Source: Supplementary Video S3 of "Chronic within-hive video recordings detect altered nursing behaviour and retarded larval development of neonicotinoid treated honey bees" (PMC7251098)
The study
The authors film inside the brood cells of small honey bee (Apis mellifera carnica) observation hives for weeks. Comb strips are turned 90° against glass, so the camera looks sideways into cells cut open lengthwise. They use this to test whether neonicotinoid insecticides fed in sugar syrup affect brood care and brood development.

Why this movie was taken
It is an illustration of worker development and of what adult bees do inside a cell, not one of the analysed recordings. It was filmed in May-June 2018 in a separate setup made for macro recordings, which the text places on top of a heat-emitting radiator. No insecticide treatment is mentioned. There are no fluorescent markers. The first part shows one cell, then the view changes to a different cell. The date is at top left with the day of development below it; the playback speed, at top right, should be read before judging durations. Title and credit cards open and close the film. No scale is given.

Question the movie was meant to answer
What happens to the brood in a worker cell over time, and what do visiting bees do there?

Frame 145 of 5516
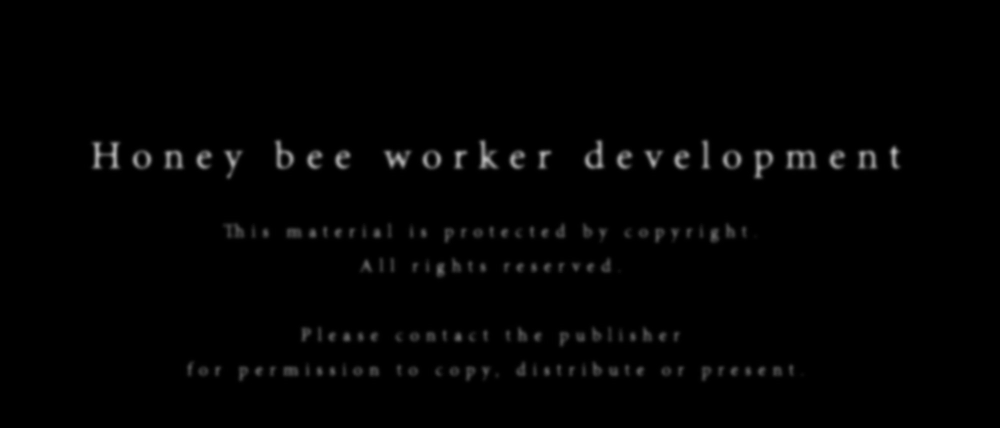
A honey bee worker develops inside one wax cell, and both the brood and the adults that tend it make up the system here. From other work, the queen lays a single egg on the cell base and the embryo hatches after about three days. Nurse bees then inspect the larva repeatedly and feed it glandular secretions from their hypopharyngeal and mandibular glands, adding pollen and honey for older worker larvae. After roughly five to six days of very fast growth, workers cap the cell with wax. The larva spins a cocoon, pupates and rebuilds its body, and the adult emerges about 21 days after laying, provided the brood stays near 34–35 °C. Workers supply that heat in a colony; here the radiator probably takes over part of the job.

The lengthwise-cut cell against glass should show both sides of this exchange: the brood's growth and metamorphosis, and what each visitor does, whether inspecting, feeding, cleaning, building or warming. With no insecticide mentioned, I take it as a picture of ordinary development.

The frame is still the title card, naming honey bee worker development, so no cell, brood or adult is visible and the starting stage cannot yet be judged.

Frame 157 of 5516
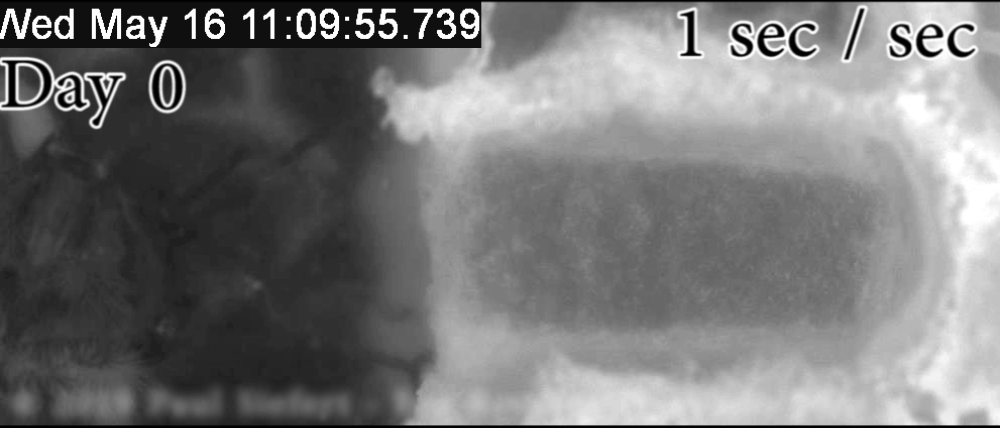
The system starts from an unoccupied brood cell on Day 0. The wax chamber is open toward the bees and closed by a rounded base at its far end, and no egg, larva or food is visible inside, although a small egg lying out of focus could be missed. At least one adult is just outside the mouth, where a hairy body and parts of its limbs can be made out, but none has entered. I cannot tell whether it is a worker or the queen.

In other colonies, workers clean and polish a cell before it is reused. The queen then inspects it head first, and her forelegs probably gauge its width, so that in a worker-sized cell she releases stored sperm and lays a fertilised, female-destined egg. The Day 0 label and real-time playback suggest that an inspection or egg laying is about to be shown, but neither has happened yet.

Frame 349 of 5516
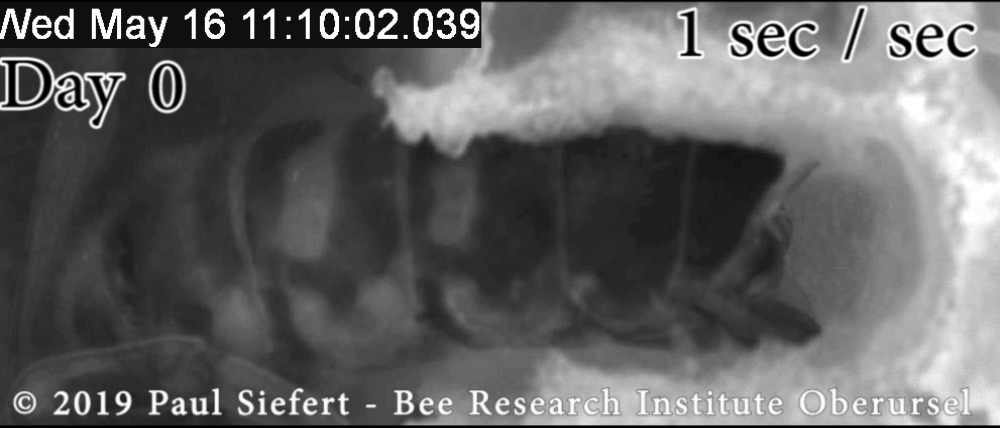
The queen has judged this cell fit for an egg and is now positioning herself to lay. The numbered disc on her thorax, her long abdomen and this rear-first entry settle the earlier uncertainty: the visitor is almost certainly the queen. She first brought her head to the mouth and held both antennae inside for about a second, probably sampling the surface for chemical cues, cleanliness and any existing occupant. The forelegs cannot be seen gauging the width, so that step remains an inference from other work.

She then turned around and backed in, her abdomen travelling most of the way to the base within about two to three seconds. At its tip the last dorsal and ventral plates stand apart, opening the sting chamber through which an egg would pass. Sensory hairs there probably help her locate the base. No egg is visible yet, and sperm release onto an egg would be internal and unseen.

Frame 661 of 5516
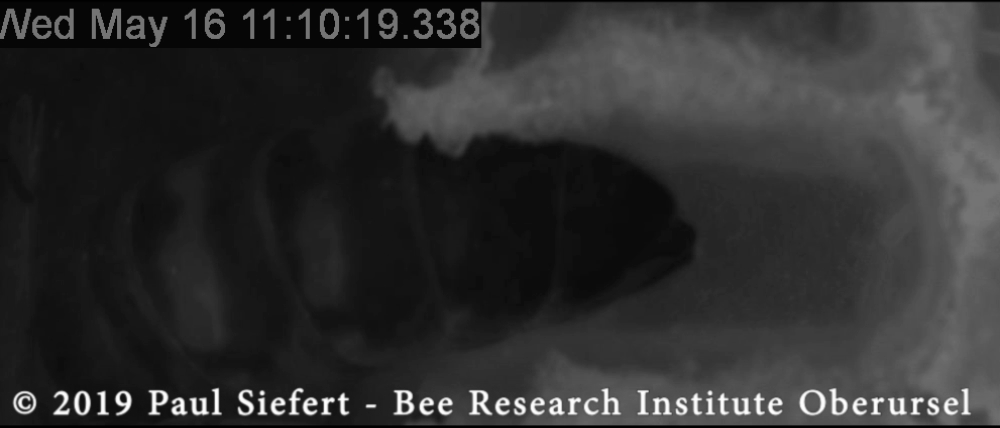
The queen has laid an egg, and a new bee's development begins here. After backing in, she held her abdomen almost still for about eleven seconds, the tip just short of the base and the last plates slightly parted. During this pause the egg was probably moving down the oviduct and past the opening of the sperm store. She then spread the plates widely and pressed the exposed chamber against the base. Within about two seconds she drew back, leaving a small pale rod on the previously bare base, and she is now backing out of the cell.

The rod projects from the wax, fitting an egg glued by one end. In other work this is the posterior end, leaving the future head free. Fertilisation is hidden, but a worker would require it. The label's change to Day 1 marks laying as the start of the first developmental day; the clock shows that only seconds have passed.

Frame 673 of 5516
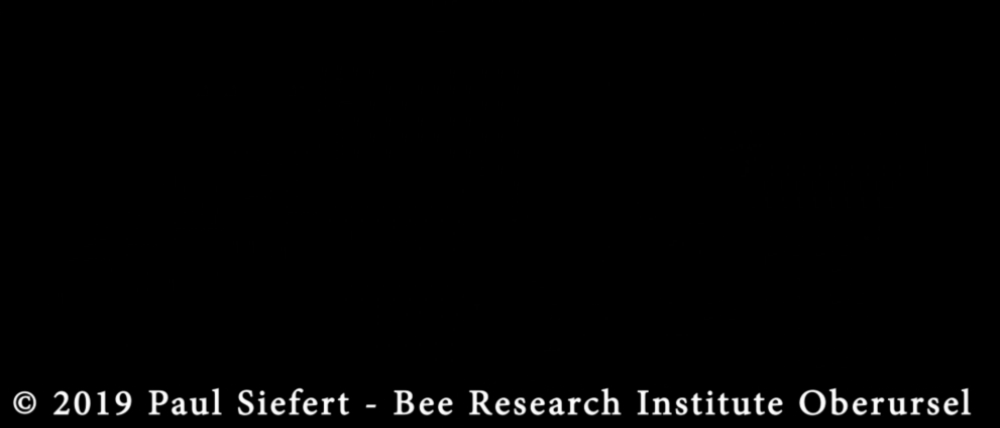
The egg and queen cannot be followed here, because the film fades to black between scenes. The last thing seen was the queen still backing out, with the egg standing on the base, so her full departure is not shown. The blackout says nothing about the brood.

In other work, a newly laid honey bee egg looks inert while it is busy inside. Its nucleus completes meiosis and, if sperm entered, joins a sperm nucleus. The nuclei then divide repeatedly in shared cytoplasm before cell membranes enclose them, all fuelled by yolk and needing warmth but no food from nurses. None of that would be visible at this magnification. The film is also known to move to a different cell at some point, so when the picture returns, the date and cell outline must show whether this is the same egg.

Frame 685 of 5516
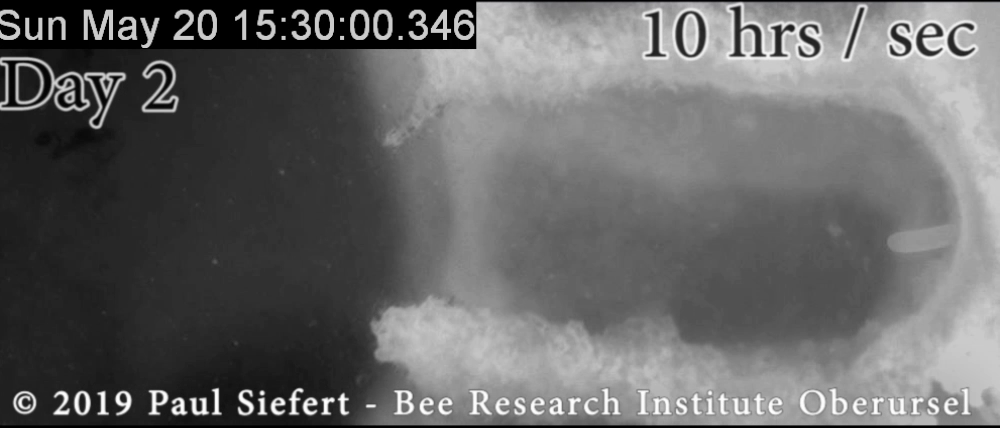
A different embryo, in another cell, is now on Day 2 and probably turning a sheet of cells into a layered body, although its shell hides this. The clock reads just over four days after the laying scene, too long for that egg to be on its second day, and the cell's outline has changed. The day label must therefore follow this egg's own timetable, and its laying was not seen. In other work, honey bee embryos gastrulate about a day and a half after laying, when future muscle and gut cells move inward. A segmented germ band then forms and organs begin to take shape. All this runs on yolk, which fits a cell with no visible food pool.

The egg is a smooth, slightly curved rod, still attached by one end to the base and projecting into the cell. Nothing shows that the larva has hatched.

No adult is visible, yet at 10 hours per second, brief inspections could easily go unseen. Warmth from the radiator and the colony probably keeps development going between visits.

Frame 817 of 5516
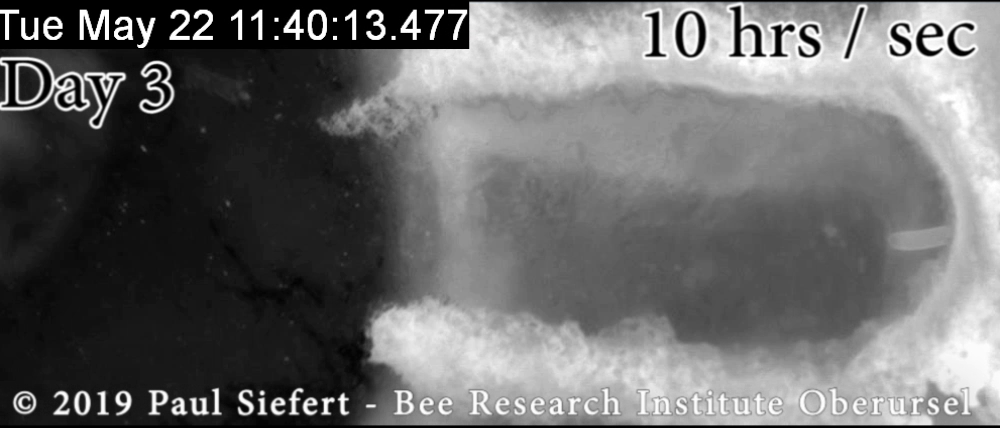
The embryo remains inside its shell after another 44 hours and is probably close to hatching. By late Day 3 in other honey bee embryos, the gut, nerve cord, tracheae and silk glands have formed, and muscles begin to move the body before the larva dissolves its way out of the shell. Here the egg stays fixed to the base with almost the same tilt, and no larva or jelly is visible, so yolk is still its only evident food.

Adults do visit. One worker leans into the mouth with both antennae extended toward the egg, probably sampling brood odour. About ten hours later another is inside head first, her head and thorax filling the outer part of the cell, without touching the egg. Three hours after that, a glassy, bright-edged lens with an irregular margin hangs from one side wall; it is still there after nearly four more hours and gone by nightfall. It is probably a droplet of clear fluid spread against the glass. In other hives, workers place such droplets on brood-cell walls for evaporative cooling and later take them up, including in hives above a heat source (PMC7968718).

Spongy wax also lengthens one rim within about 14 hours, probably as mandibles add and knead wax; the builders are not caught in the act.

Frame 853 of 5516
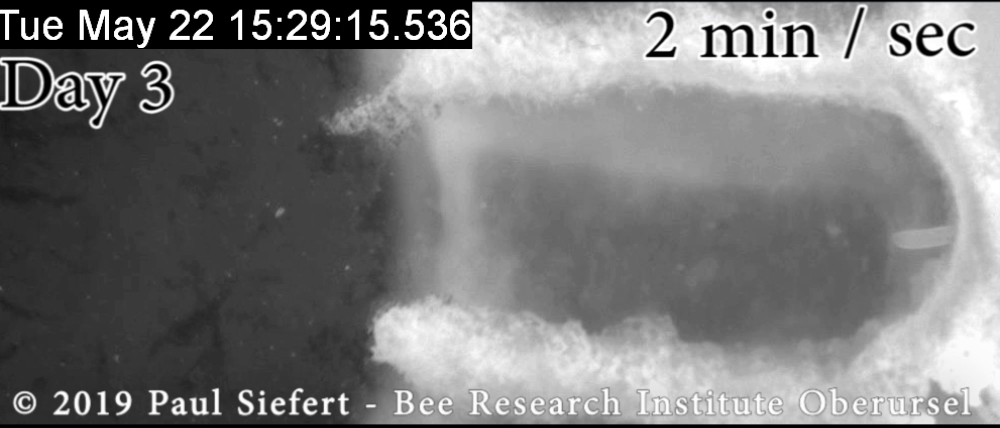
The embryo is still enclosed in its shell nearly four hours later, with no clear bending, shell loss or jelly beside it. The egg keeps its rod shape and its hold on the base, so any final preparation is still internal. In other honey bee work, an embryo about to hatch swallows the remaining fluid, fills its tracheae with air and flexes repeatedly, while enzymes probably weaken and dissolve the chorion. That movement would be easy to miss at 10 hours per second. Playback has now slowed to 2 minutes per second, fast enough to shorten hatching but slow enough to show flexing, although hatching has not begun visibly.

One adult walks past just outside the mouth, its banded abdomen and legs visible, without entering. About half an hour later the mouth is empty. The egg needs no feeding, so this lack of contact is not neglect; the embryo depends on yolk and steady warmth.

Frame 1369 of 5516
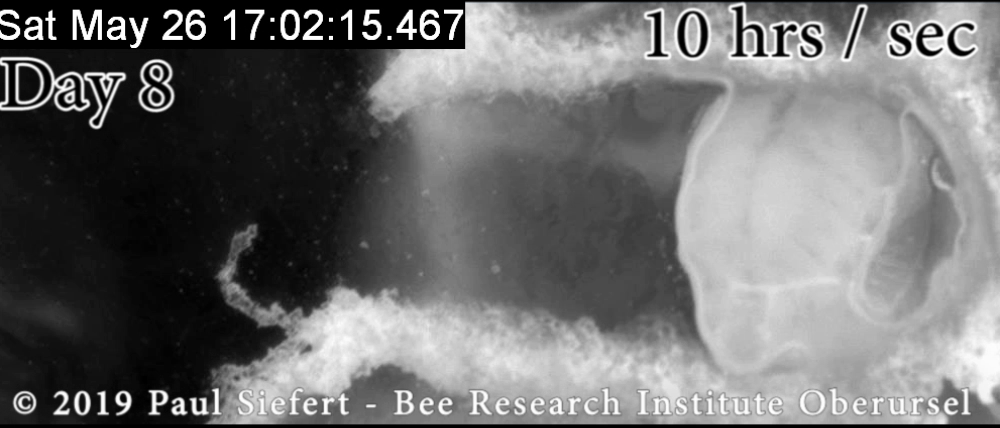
The embryo has hatched, and the larva has turned nurse-supplied food into enormous growth. Over about nine minutes at the start of Day 4, the egg tilted further and further from its upright stance, then dropped onto the base within some forty seconds and its rod was gone. In other recordings, hatching larvae likewise bend increasingly until the head end touches the wax, and then sink down (PMC7968718). A pale mound first shows at about 27 hours, it spans the base by 67 hours, and by 97 hours the larva fills roughly half the cell's depth.

In other honey bee work, nurse secretions support this growth, with larval gut cells enlarging and the fat body storing fat, glycogen and protein for metamorphosis. Fat body probably makes the larva so pale, while the fine branching lines resemble air-filled tracheae.

Workers enter head first. One has her head inside four hours after hatching, and another has head and thorax inside at 34 hours, antennae reaching toward the brood. These postures fit inspection or feeding, but mouthparts and food are not visible. Soon after hatching, a glassy droplet again hangs from one side wall.

One rim has thickened and lengthened, and a thin strand curves from it. The strand resembles the wax strings workers draw from old comb, so it could be early capping or only remodelling.

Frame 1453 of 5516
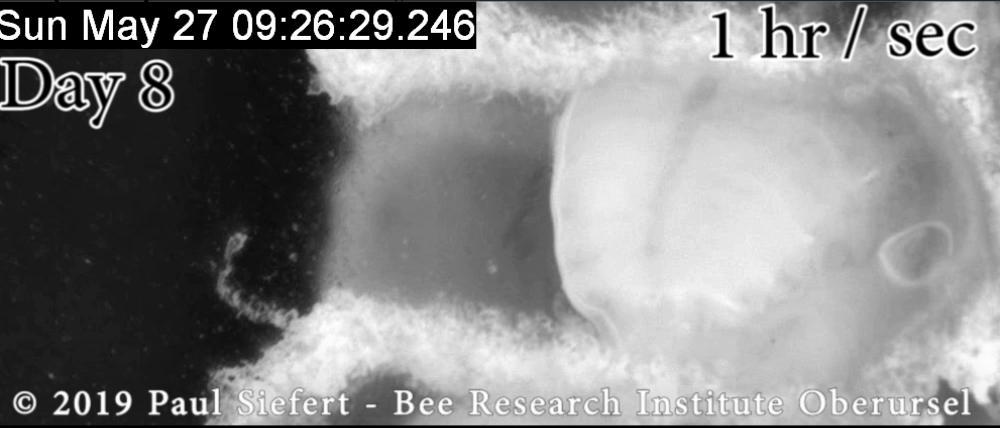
The larva is still growing and probably still feeding. In about 16 hours its leading surface moves outward until the body fills well over half the cell's depth. Some of that advance may be a change of posture, because the larva is turning in its curl: segment grooves and a bright elongated patch, perhaps gut or fat seen through the skin, come and go. In other work, honey bee larvae circle on the base as they feed. This one has not yet stretched out along the cell, as larvae do for spinning.

A worker enters head first in the morning and stretches both antennae onto or very near the larva; twenty minutes later a long antenna reaches it again. By touch and scent she could judge hunger and age, but no food transfer is visible.

Overnight, wax lengthened the rim opposite the thin strand, so workers are still building. The strand itself did not advance, so it gives no sign of capping yet. The larva remains uncapped and open to nurses.

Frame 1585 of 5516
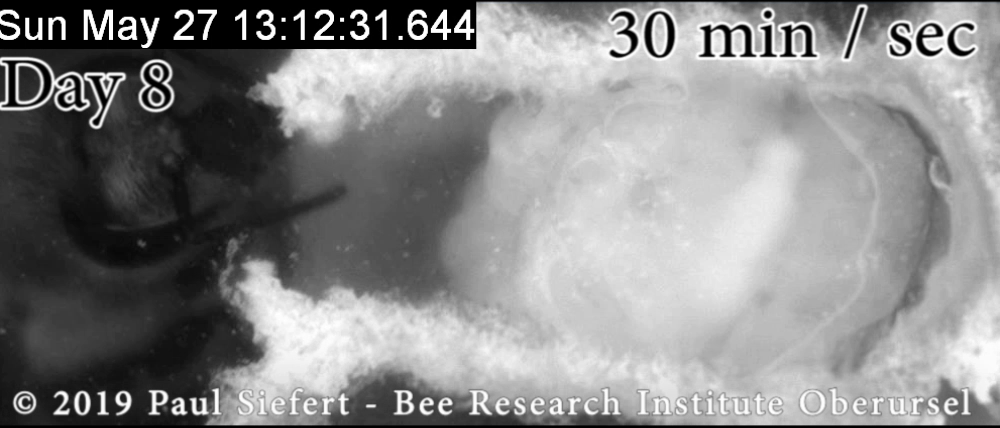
Workers have begun building the cell outward and probably starting its cap, while the larva still circles inside. The wax edge changed little until late morning. Then, within about 40 minutes, both rims lengthened, and one now thickens inward around the thin strand, which may become part of the closure. A worker stands at the mouth as this happens, her antennae reaching in and her head later entering, so she is probably checking the larva and shaping wax with her mandibles, though neither the mandibles nor food transfer can be seen. In other colonies, esters on the skin of old larvae prompt capping.

The larva's grooves and loop return to nearly the same arrangement about three hours apart, which fits repeated turning in its curl. Its front edges outward, and a dark gap opens at the base. It may be loosening from the base before stretching out, but this could also be posture; no spinning is visible.

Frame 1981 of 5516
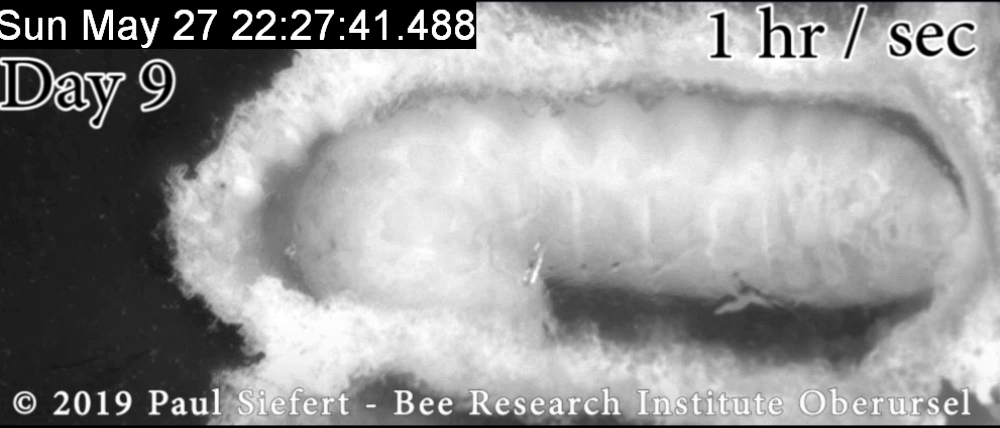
Workers have sealed the cell, and the larva has switched from feeding to moving along the chamber, probably to spin its cocoon. Both rims grew together into a continuous spongy cap in about 40 minutes, the last gap closing within about eight. The larva did not wait for this: while the gap was still open it left the base, stretched toward the mouth and began shifting its curl. In other recordings too, cocooning starts before the cap is complete (PMC7968718). Nurses can no longer feed it, so its stored reserves must fuel metamorphosis; in other colonies, the porous cap still lets gases pass.

Over the next eight hours the larva stretches along the cell and folds back on itself. The bend lies near the cap, then near the base, then near the cap again, showing repeated reversals by a muscular body that almost fills its space. Such somersaults let a spinning larva apply silk from its labial glands to all the walls. The bright strand at the fold could be silk, but no cocoon sheet is resolved yet, and emptying of the gut is not identifiable.

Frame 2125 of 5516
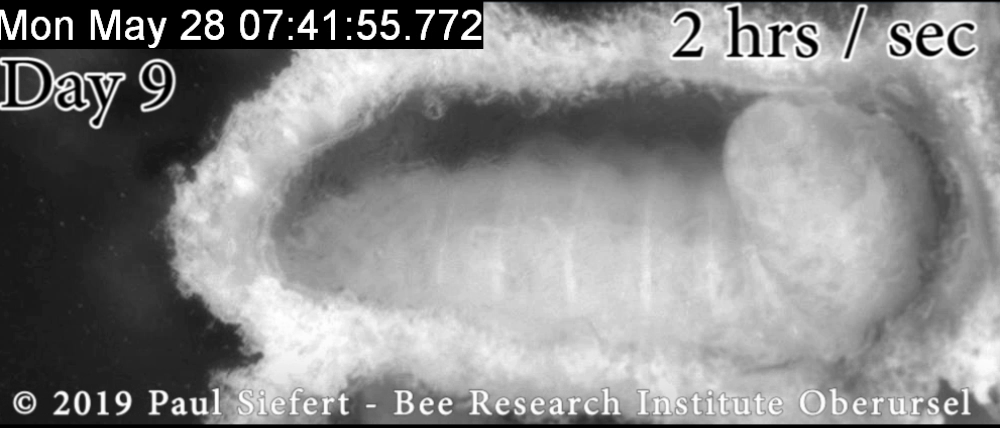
The sealed larva keeps reversing through the night, and its cocoon now begins to show. Smooth, thin lines curve parallel to the cap just inside the spongy wax. They were absent that evening, appear by about 01:00 to 02:30, and afterwards keep the same place whatever the larva's posture. They are probably silk sheets laid against the cap, since a fold of the body would move with it.

Over about nine hours the larva passes from a fold near the cap to stretched postures along the cell, then curls into a tight loop toward the base, leaving the cap end empty. About 80 minutes later it has one tapered end near the cap and a rounded end folded back at the base. Body-wall muscles probably squeeze the blood-filled body against the walls, bending and turning it without useful legs. In other work, such turns let the labial gland opening near the mouth coat every wall with silk, about 57 somersaults over 32 hours (PMC7968718).

The pale segmental bands may be tracheae or fat seen through the skin. The body remains larval, with no pupal appendages, and the cap stays closed, so stored reserves must be fuelling this work.

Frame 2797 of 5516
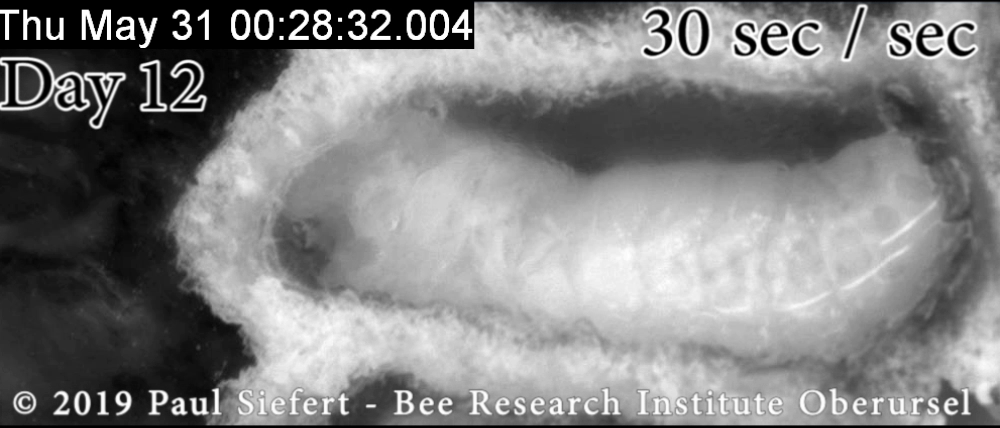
The larva has emptied its gut, finished spinning, passed through a still prepupal phase, and is now apparently moulting into a pupa. Dark material first appears at the base on the morning of Day 9 and spreads along it within about 45 minutes. It is probably gut waste, and it then stays put while the larva goes on reversing for some eleven hours more, fitting waste pinned against the wall and covered by later silk. Reversals cease on the evening of Day 10, about 30 hours after the larva first left the base. It then lies along the cell with one end near the cap, drawn back and thickened, barely moving for two days, fitting a pupa forming beneath loosened larval skin. In other insects, an ecdysteroid surge with little juvenile hormone drives this change.

The rapid phase comes on Day 12. In about seven minutes the front swells toward the cap, probably as abdominal contractions push blood forward to expand the head and thorax and split the old skin. Bright lengthwise strands appear toward the rear and lengthen within two minutes, probably old tracheal linings pulled from the spiracles as the skin slides back. The split itself and distinct pupal appendages are not resolved.

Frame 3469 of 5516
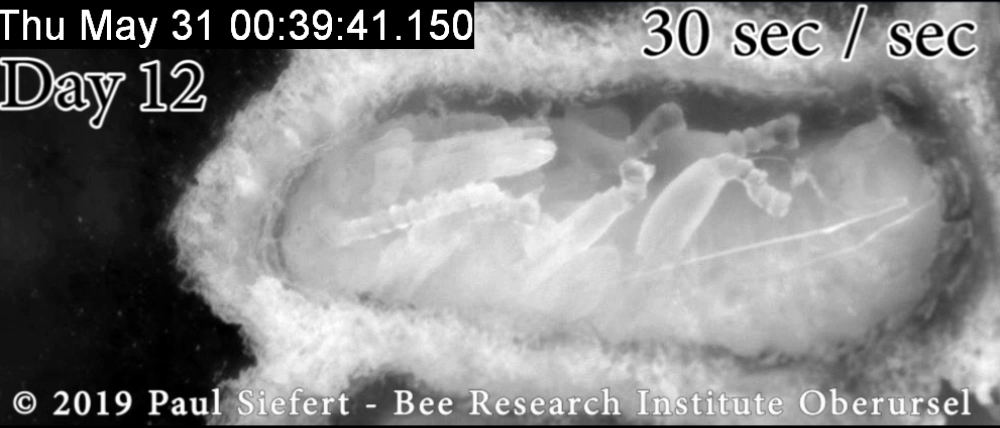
The bee has shed most or all of its larval skin and become a pupa in about eleven minutes, which confirms the moult I had only inferred. The skin slips backward, so appendages come free from head to tail: mouthparts and a ringed antenna first, then legs with jointed feet, with wing pads lying between them. They appear too fast to be newly grown. In other work, imaginal discs build them beforehand and evert them beneath the larval skin; blood pressure then probably extends them.

The head end alternately pulls back from the cap and presses against it, fitting the pumping abdominal contractions that, in other insects, ecdysis-triggering hormone and related neuropeptides coordinate. Bright branched strands shift from the thorax toward the rear and end as taut lines running to the base. This strengthens their reading as cast tracheal linings, still attached to skin probably crumpled there. The pupa's cuticle looks pale and soft, so tanning lies ahead.

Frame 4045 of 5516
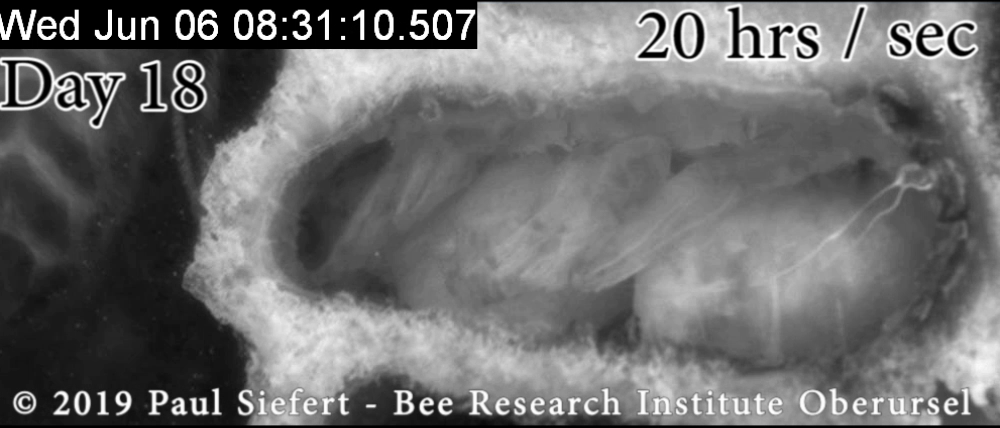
The pupa has settled into its adult outline and is now pigmenting and hardening its cuticle while adult tissues mature inside. It first rolls for several minutes, turning back and belly by turns to the glass. Within about 45 minutes of the moult, legs, antennae and wing pads lie folded against the body and a deep waist separates thorax from abdomen. The posture then barely changes for six days, though internally this is far from rest. In other work, larval muscle and fat body are remodelled as flight muscle and adult nervous system develop, all on stored reserves.

Colour comes in sequence. A slanting oval on the head, probably the compound eye, darkens steadily from Day 13 and stands out dark by Day 16, fitting ommochrome build-up. Head and thorax darken by Day 18 ahead of the abdomen, while the wax stays bright, so this is not just dimmer light. In honey bees, falling ecdysteroid permits such tanning, with laccase cross-linking the cuticle.

The wings remain short, folded pads. The bright strands persist outside the abdomen, supporting cast tracheal linings.

